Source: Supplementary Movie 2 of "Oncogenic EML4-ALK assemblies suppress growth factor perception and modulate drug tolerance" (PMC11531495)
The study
EML4-ALK is an oncogenic fusion kinase, already known to form protein assemblies in the cytoplasm. The authors use optogenetics and live imaging in human cells to ask how it affects signalling from receptors at the cell membrane, and what ALK inhibitor drugs change. GRB2 is an adapter protein used by both EML4-ALK and membrane receptors such as EGFR.

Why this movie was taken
To follow GRB2 in living cells during drug treatment. The cells are Beas2B, a non-transformed human lung epithelial line, with GRB2 tagged at its own gene with the fluorescent protein mNeonGreen2 (label Grb2:mNG, shown in grey). They carry EML4-ALK variant 1 by transient transfection; arrows labelled +EML4-ALK mark expressing cells. EML4-ALK itself is not shown. The drug is crizotinib, 1 µM (label +ALKi). Single panel, spinning-disk confocal; the methods give one image every 5 min. The printed clock runs from 0 to 128 min. The length of the scale bar is not stated.

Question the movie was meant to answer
Does the distribution of GRB2 inside cells change when ALK is inhibited, and if so, how, when and in which cells?

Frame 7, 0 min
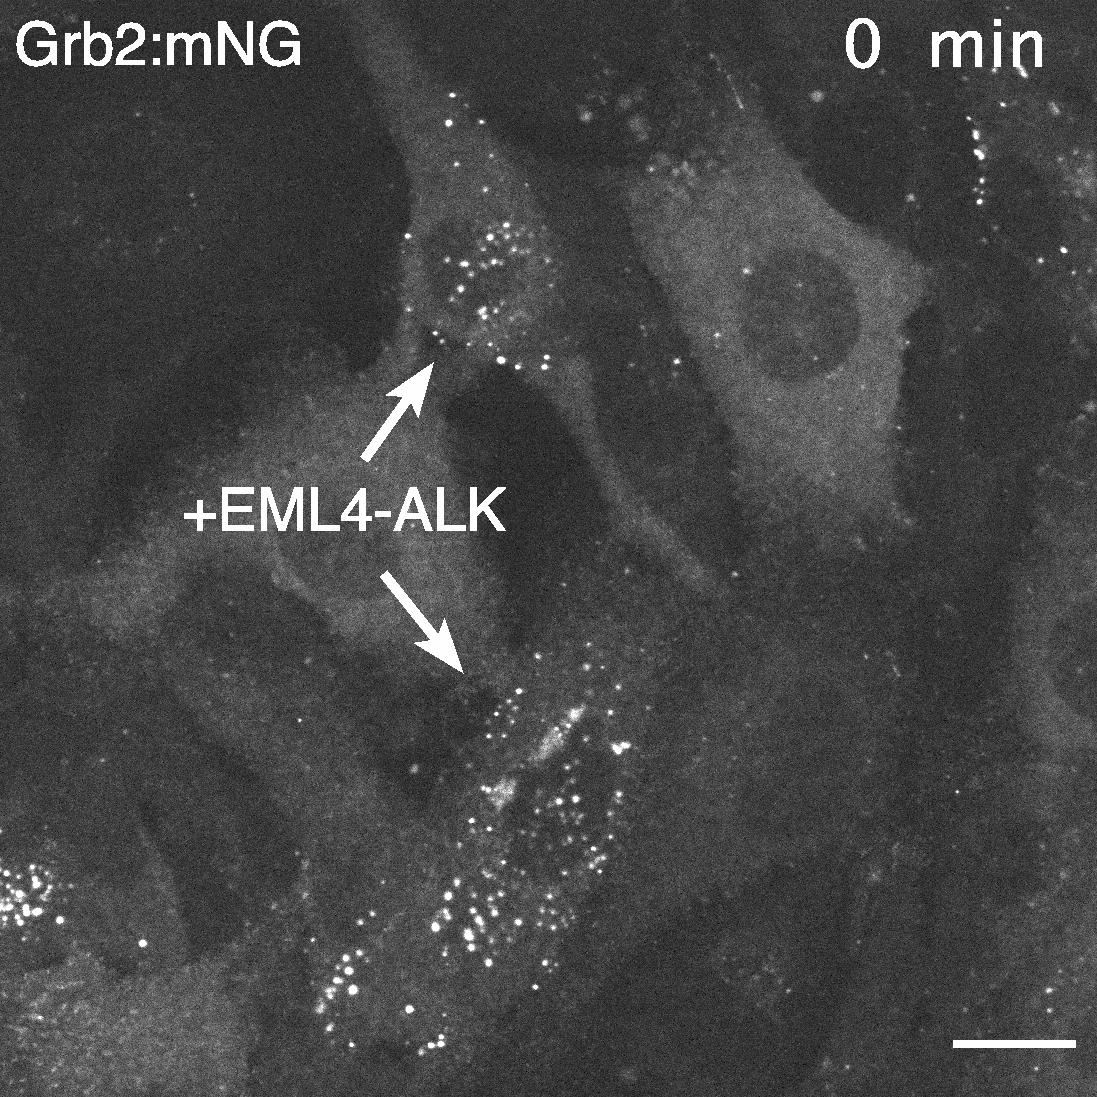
GRB2 is an adapter: its SH2 domain binds phosphotyrosines on active receptors such as EGFR, and its SH3 domains bring in SOS, which activates RAS. In an unstimulated cell most GRB2 is therefore expected to be dissolved in the cytosol, ready for recruitment. EML4-ALK diverts this adapter. From other work, the EML4 part drives self-association, the clustered ALK kinases phosphorylate one another, and GRB2 docks on the resulting assemblies (PMC8127962).

Before any drug label appears, both states are present. The two marked cells concentrate GRB2 into dozens of compact puncta; those that overlap the dark nucleus probably lie in cytoplasm above or below it. The lower cell holds more than twice as much punctate GRB2 as the upper one, plus a few larger, irregular patches, perhaps merged assemblies or GRB2-rich membranes. Several unmarked neighbours keep GRB2 almost evenly spread through the cytoplasm, with a dimmer nucleus, so the tagged protein does not form abundant puncta by itself. Unmarked cells at the field edges also carry bright puncta; they may be transfected too, but EML4-ALK is not shown.

Both marked cells have a cytosol only about half as bright above background as their brightest diffuse neighbours, which fits sequestration, although cell thickness and GRB2 level also differ between cells. Crizotinib will test whether kinase activity holds GRB2 there: if so, puncta should fade and cytosolic GRB2 rise. GRB2 alone cannot show whether the EML4-ALK scaffold itself persists; in other work, kinase-dead EML4-ALK forms few assemblies (PMC8127962, PMC8647013), so the scaffold could dissolve too.

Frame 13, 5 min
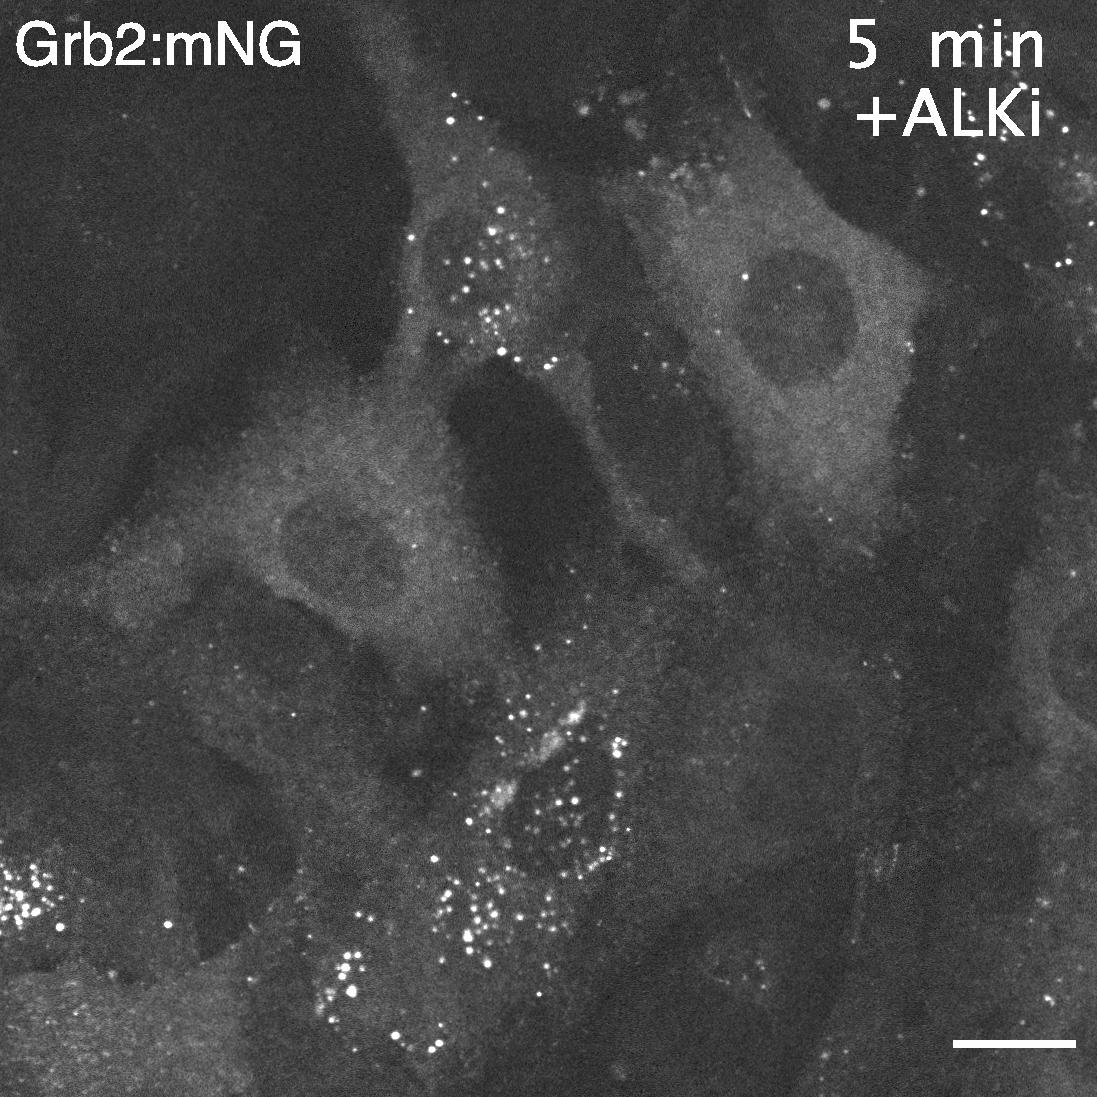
GRB2 is still held on the EML4-ALK assemblies in this first frame labelled with crizotinib. Both marked cells keep dozens of bright puncta in much the same groupings, with nearly unchanged total punctate signal. The lower cell keeps its irregular patches, and neither cell's cytosol brightens clearly. Individual puncta have shifted slightly, as cytoplasmic bodies do, though small focus changes could also contribute.

The exposure is at most about five minutes, so this does not yet argue against dependence on kinase activity. Crizotinib must enter the cells and occupy ALK's ATP pocket, which stops new phosphorylation but does not erase existing phosphotyrosines. Phosphatases must remove those. GRB2 may also be slow to leave: in earlier work in the same cell type, bleached GRB2 on EML4-ALK granules recovered little and unevenly (PMC8127962), although single SH2 contacts are usually brief. Many binding sites in each assembly could cause this by recapturing GRB2. The lag therefore probably combines drug entry, dephosphorylation and slow escape, which this movie cannot separate.

The unmarked cell between the two marked ones keeps its GRB2 diffuse around a dimmer nucleus, so the drug has no obvious early effect there.

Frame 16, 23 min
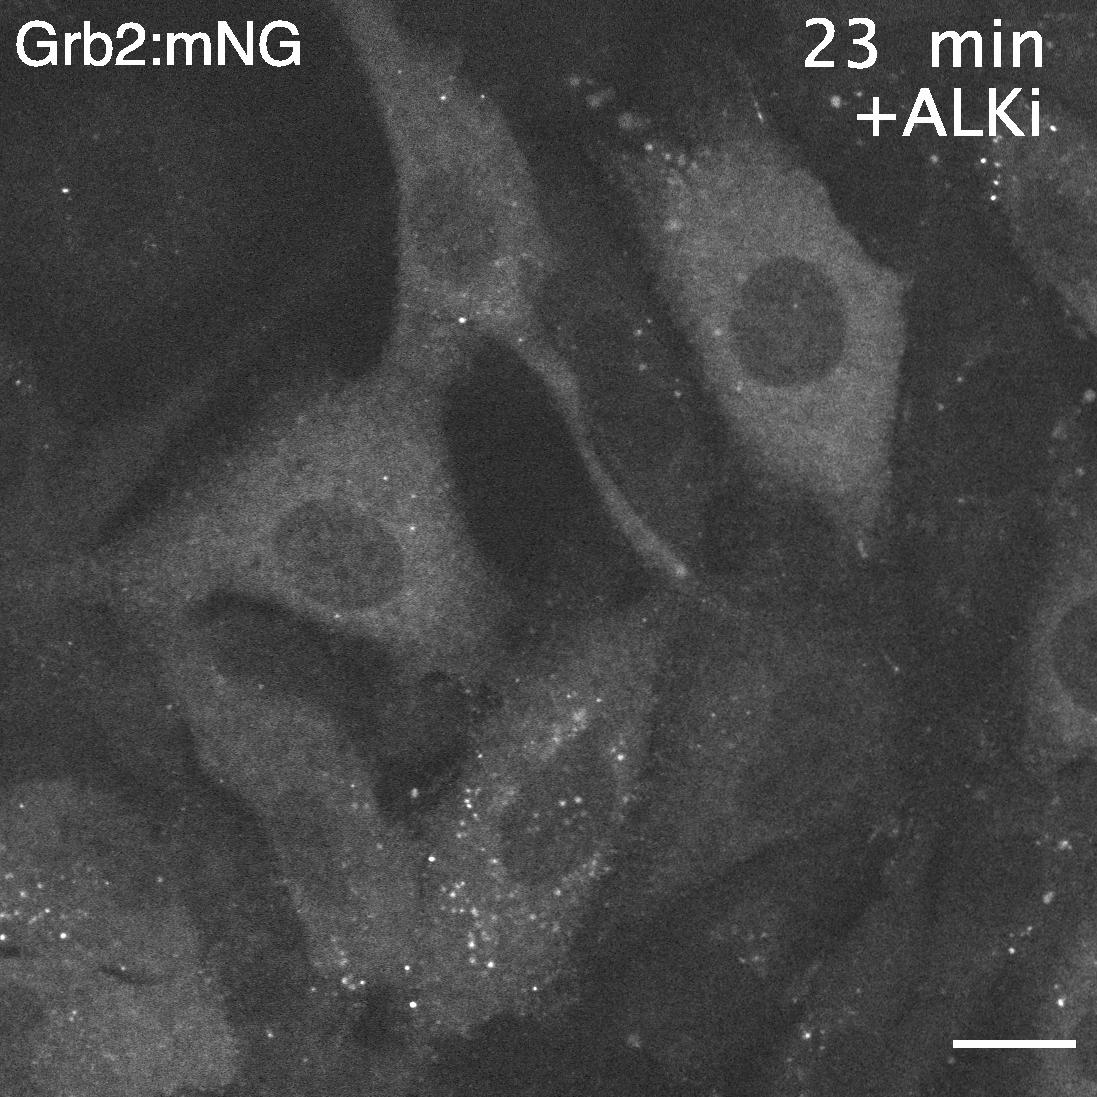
GRB2 is now leaving the EML4-ALK assemblies and returning to the cytosol, in both marked cells over nearly the same minutes. In the upper cell, punctate signal falls to roughly half to two thirds of its 5 min value by 13 min and to a fifth or less by 23, when one bright survivor stands out. The lower cell falls to about two thirds and then to a fifth to a third, so it lags only slightly. Dozens of its puncta remain largely because it began with more than twice as many, while its irregular patches fade. A punctate cell at the left edge behaves similarly, supporting the guess that it is transfected; puncta at the upper right edge thin out less completely.

The cytosol of both marked cells rises by roughly a quarter to two fifths above background, while diffuse neighbours change by less than a tenth. This argues for release rather than bleaching or a general focus change. With ALK blocked, phosphatases probably strip the docking phosphotyrosines faster than they are replaced. Whether the scaffold itself dissolves remains unseen.

An elongated cell becomes distinct beside the lower marked cell as its own cytosol brightens. The lowest-left puncta, easily assigned to the marked cell earlier, probably belong to this neighbour and fade on the same schedule, so it is probably transfected too.

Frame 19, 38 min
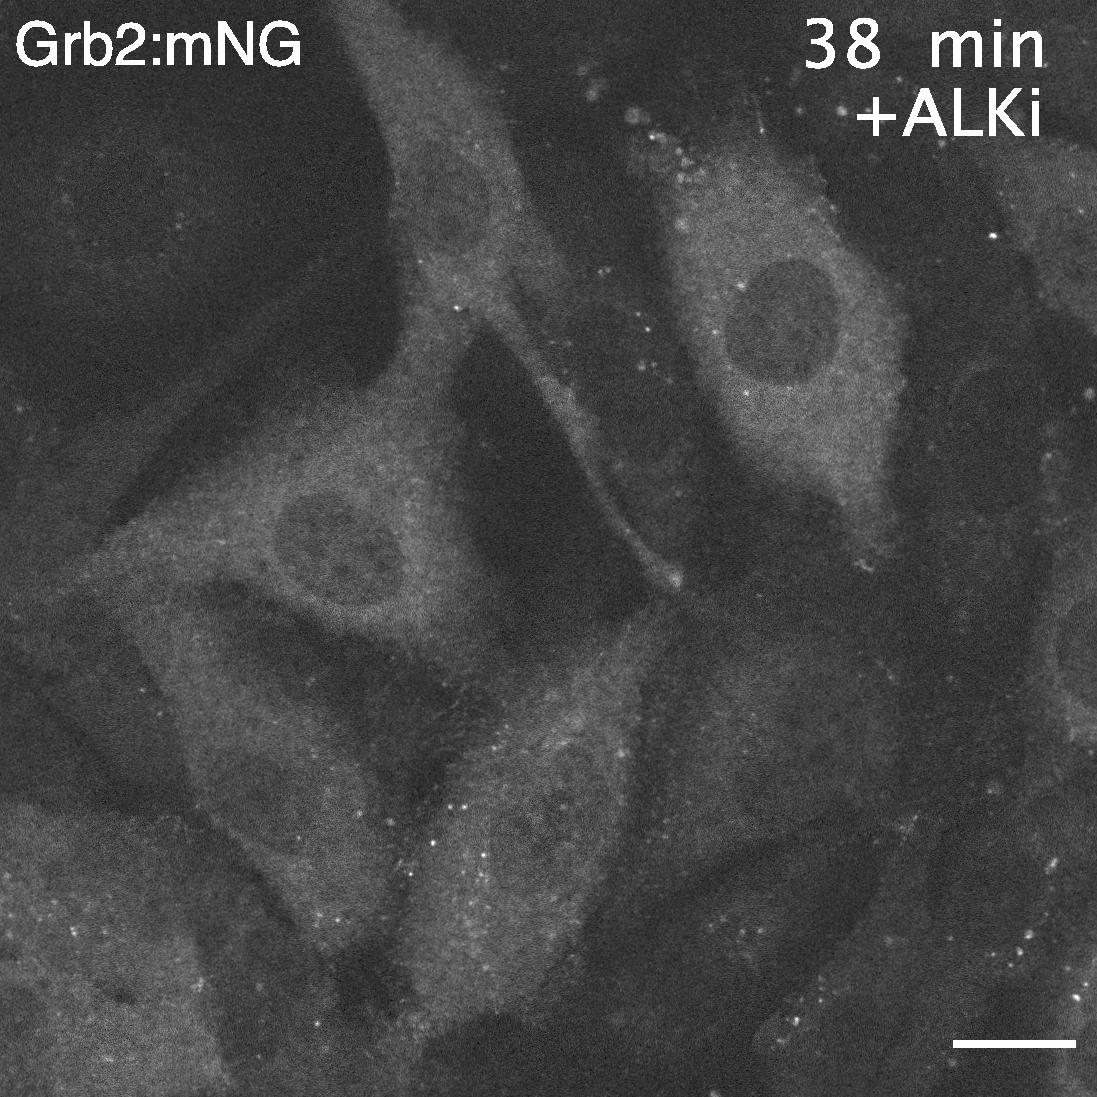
The lower marked cell now clears most of what was left on its EML4-ALK assemblies; the larger part of its GRB2 had already gone by 23 min. Its clear puncta drop from about 30 at 28 min to about 20 at 33 and about a dozen at 38, mostly along one side, in an otherwise fairly even cytoplasm. Its irregular patches fade almost completely over the same period, so GRB2 there also probably depended on ALK activity. The upper cell's bright survivor dims too, and puncta thin out in the lower-left cell and in the elongated cell. A clear gap beside the elongated cell supports assigning the puncta at its tip to it.

Cells thus differ more in how many puncta they had to lose than in how fast they lose them. This is expected if each assembly sheds GRB2 at a similar rate once ALK is blocked. Some dim cells near the lower right edge keep bright puncta; these could be slow assemblies or ALK-independent sites such as endosomes. The released GRB2 should be available to membrane receptors, but recruitment to them is not evident here: no cell gains the dense fine membrane dots that EGF produces in diffuse cells of this line in the study's companion movie.

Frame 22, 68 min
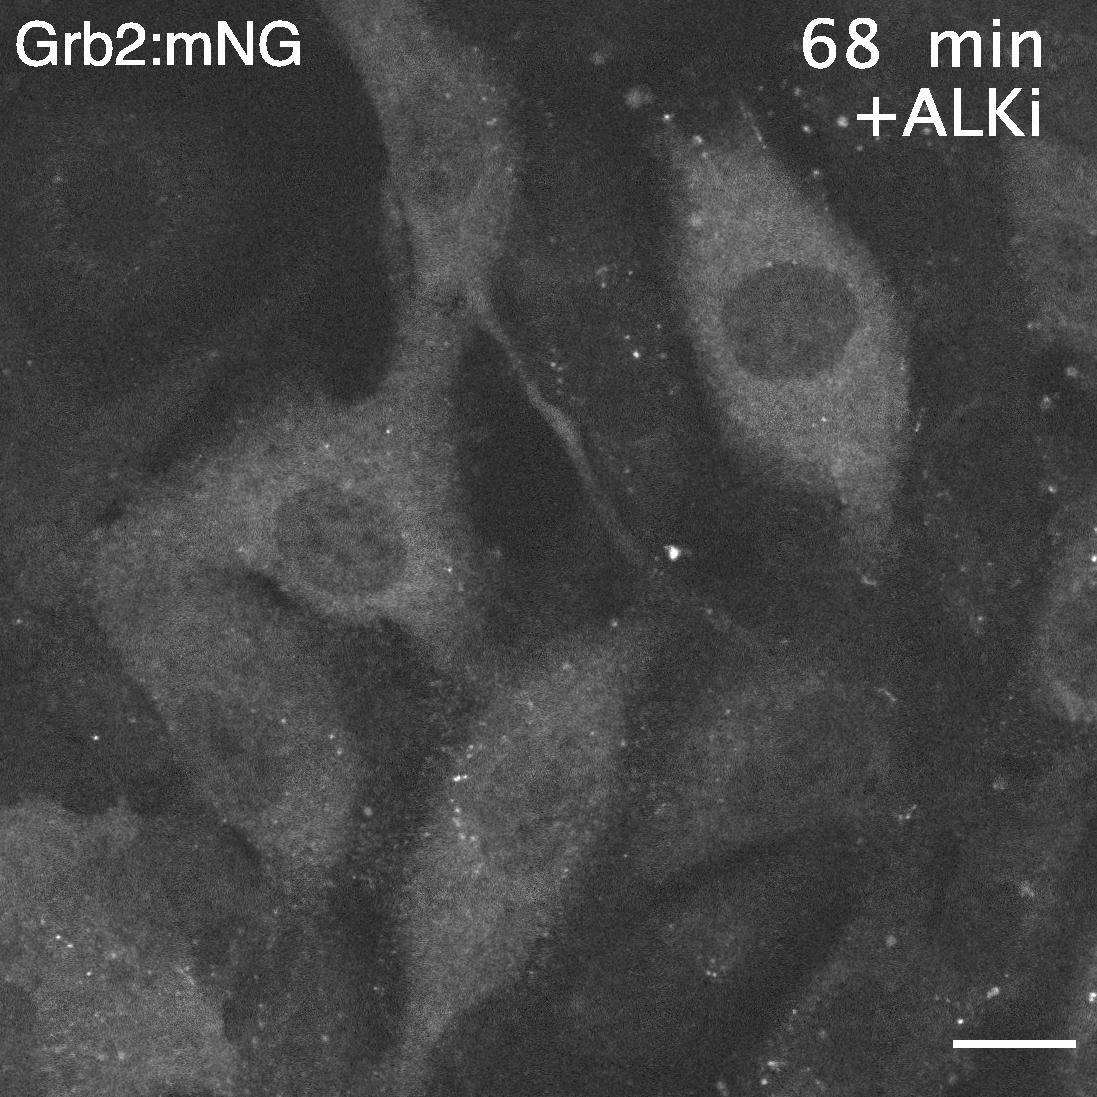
GRB2 has largely settled into its drug-treated distribution: after the rapid release, most of it stays dispersed in the cytosol, and the dense field of assemblies does not re-form. The upper marked cell remains almost evenly filled around a faintly darker nucleus. The lower marked cell loses the last faint traces of its irregular patches, yet still has roughly a dozen or slightly more clear puncta along one side at 43, 48 and 68 min. Sustained dispersal fits continued ALK inhibition, with too few phosphotyrosines left to hold GRB2.

The remaining puncta change position and do not steadily disappear, so they may be a different pool. GRB2 could sit there on receptor-bearing endosomes, as known from EGFR work, or on a few drug-resistant assemblies. The diffuse unmarked cell between the marked pair also shows a few small spots, which favours some ALK-independent sites. One exception to the overall dispersal is a single body at the tip of the upper marked cell's long process, which becomes much brighter by 68 min. It may be membrane or endosomes gathered at the tip, or material shed there; one body is not evidence that ALK signalling returns. The clock jumps from 48 to 68 min, so individual puncta cannot be followed, and turnover could look like persistence.

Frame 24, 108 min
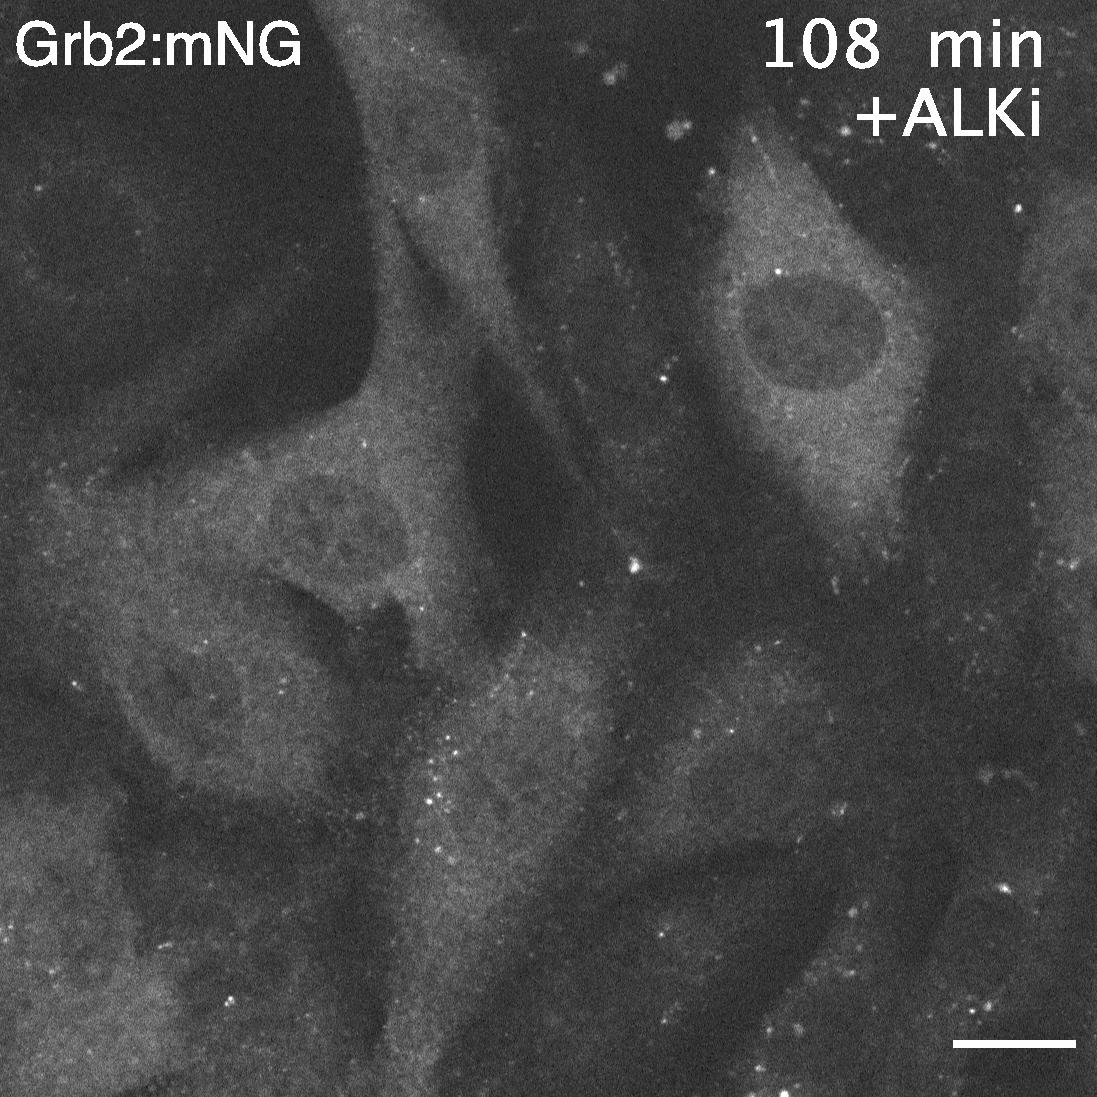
GRB2 keeps its drug-treated distribution through 88 and 108 min. It stays mostly dissolved in the cytosol, with no general return to puncta, so ALK signalling has probably not recovered enough to rebuild many docking sites. The upper marked cell remains smoothly filled around its faintly darker nucleus, apart from a few small spots. A brighter spot at a nuclear edge at 88 and 108 min belongs to the large diffuse, unmarked cell beside it. That spot could be an endosome or lysosome, and its presence in a cell without EML4-ALK puncta argues against a leftover assembly.

The lower marked cell still carries roughly a dozen compact puncta along the same side, although their arrangement changes. A pool persisting this long after most GRB2 has left supports a separate, slowly exchanging or ALK-independent site, but with images 20 min apart, replacement of individual puncta cannot be excluded. The dim cell next to it also shows a few spots, so such sites need not be unique to marked cells.

The cells keep changing shape. The upper marked cell draws apart from the diffuse neighbour below it, leaving a gap between them at 108 min, and its body tapers into a broader process base while the far part thins. The bright body remains at the process tip. The dispersed GRB2 therefore sits in live, motile cells, not in cells that have collapsed.

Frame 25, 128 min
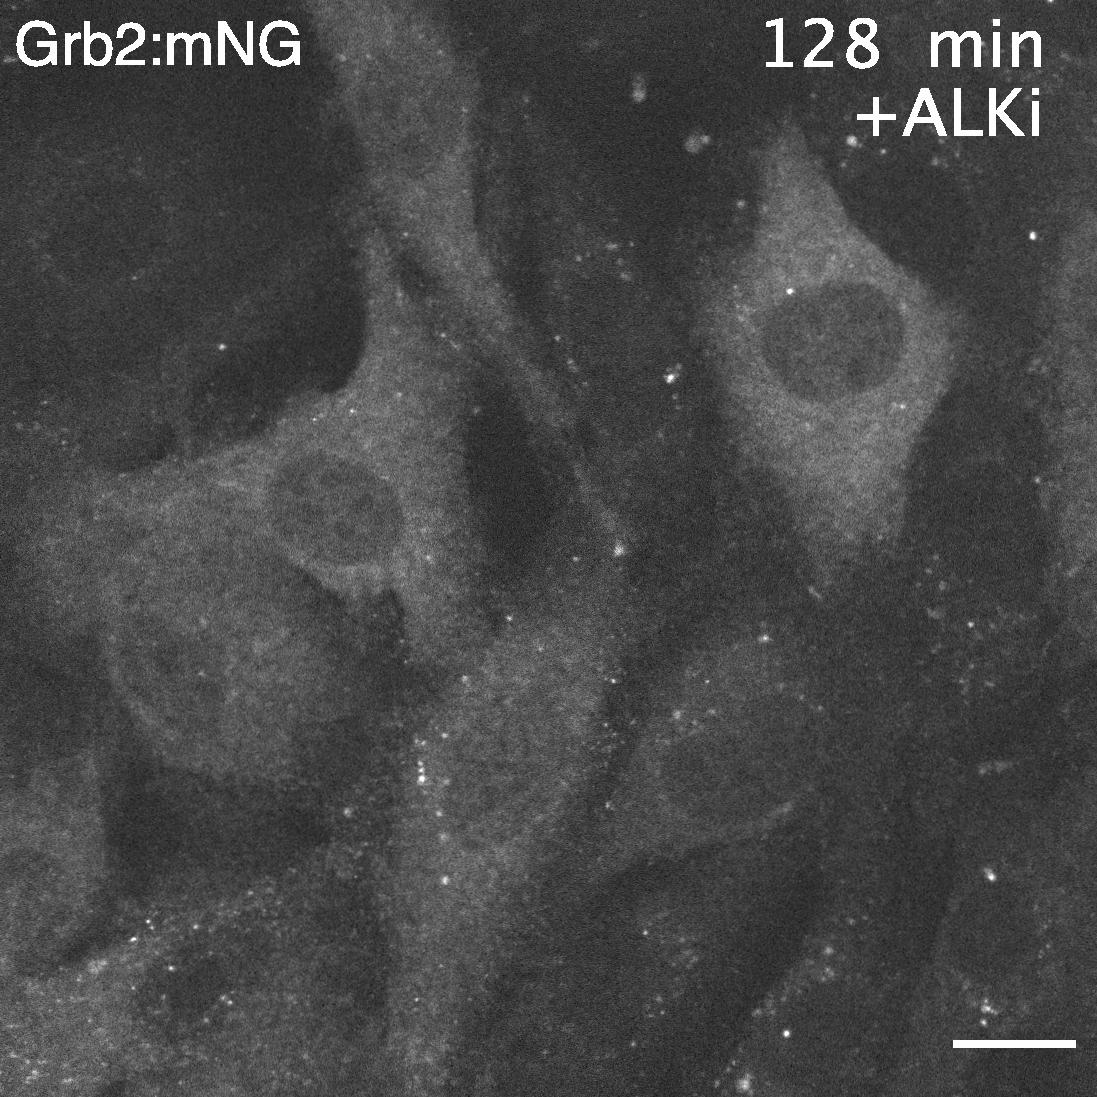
GRB2 stays released to the end of the movie: after about two hours in crizotinib, no cell rebuilds the dense field of puncta that the marked cells had at the start. The upper marked cell remains evenly filled, and its lower end has spread further into the base of its process, with the bright body still at the tip. In the diffuse unmarked cell beside it, the spot again lies at the nuclear edge although the nucleus has shifted, so it is probably a single lasting perinuclear body such as an endosome or lysosome.

The lower marked cell now shows somewhat fewer clear puncta, several lined up along the same side. This could be slow loss, movement or a focus change, so the residual pool may not be as fixed as it seemed at 108 min.

At the lower left, cells rearrange and a cell with many small puncta becomes distinct around a dark nucleus. It has probably moved or come into focus, so its puncta alone do not show renewed ALK signalling. Most GRB2 retention on assemblies therefore appears to need ALK activity, while the fate of the EML4-ALK scaffold remains unseen.

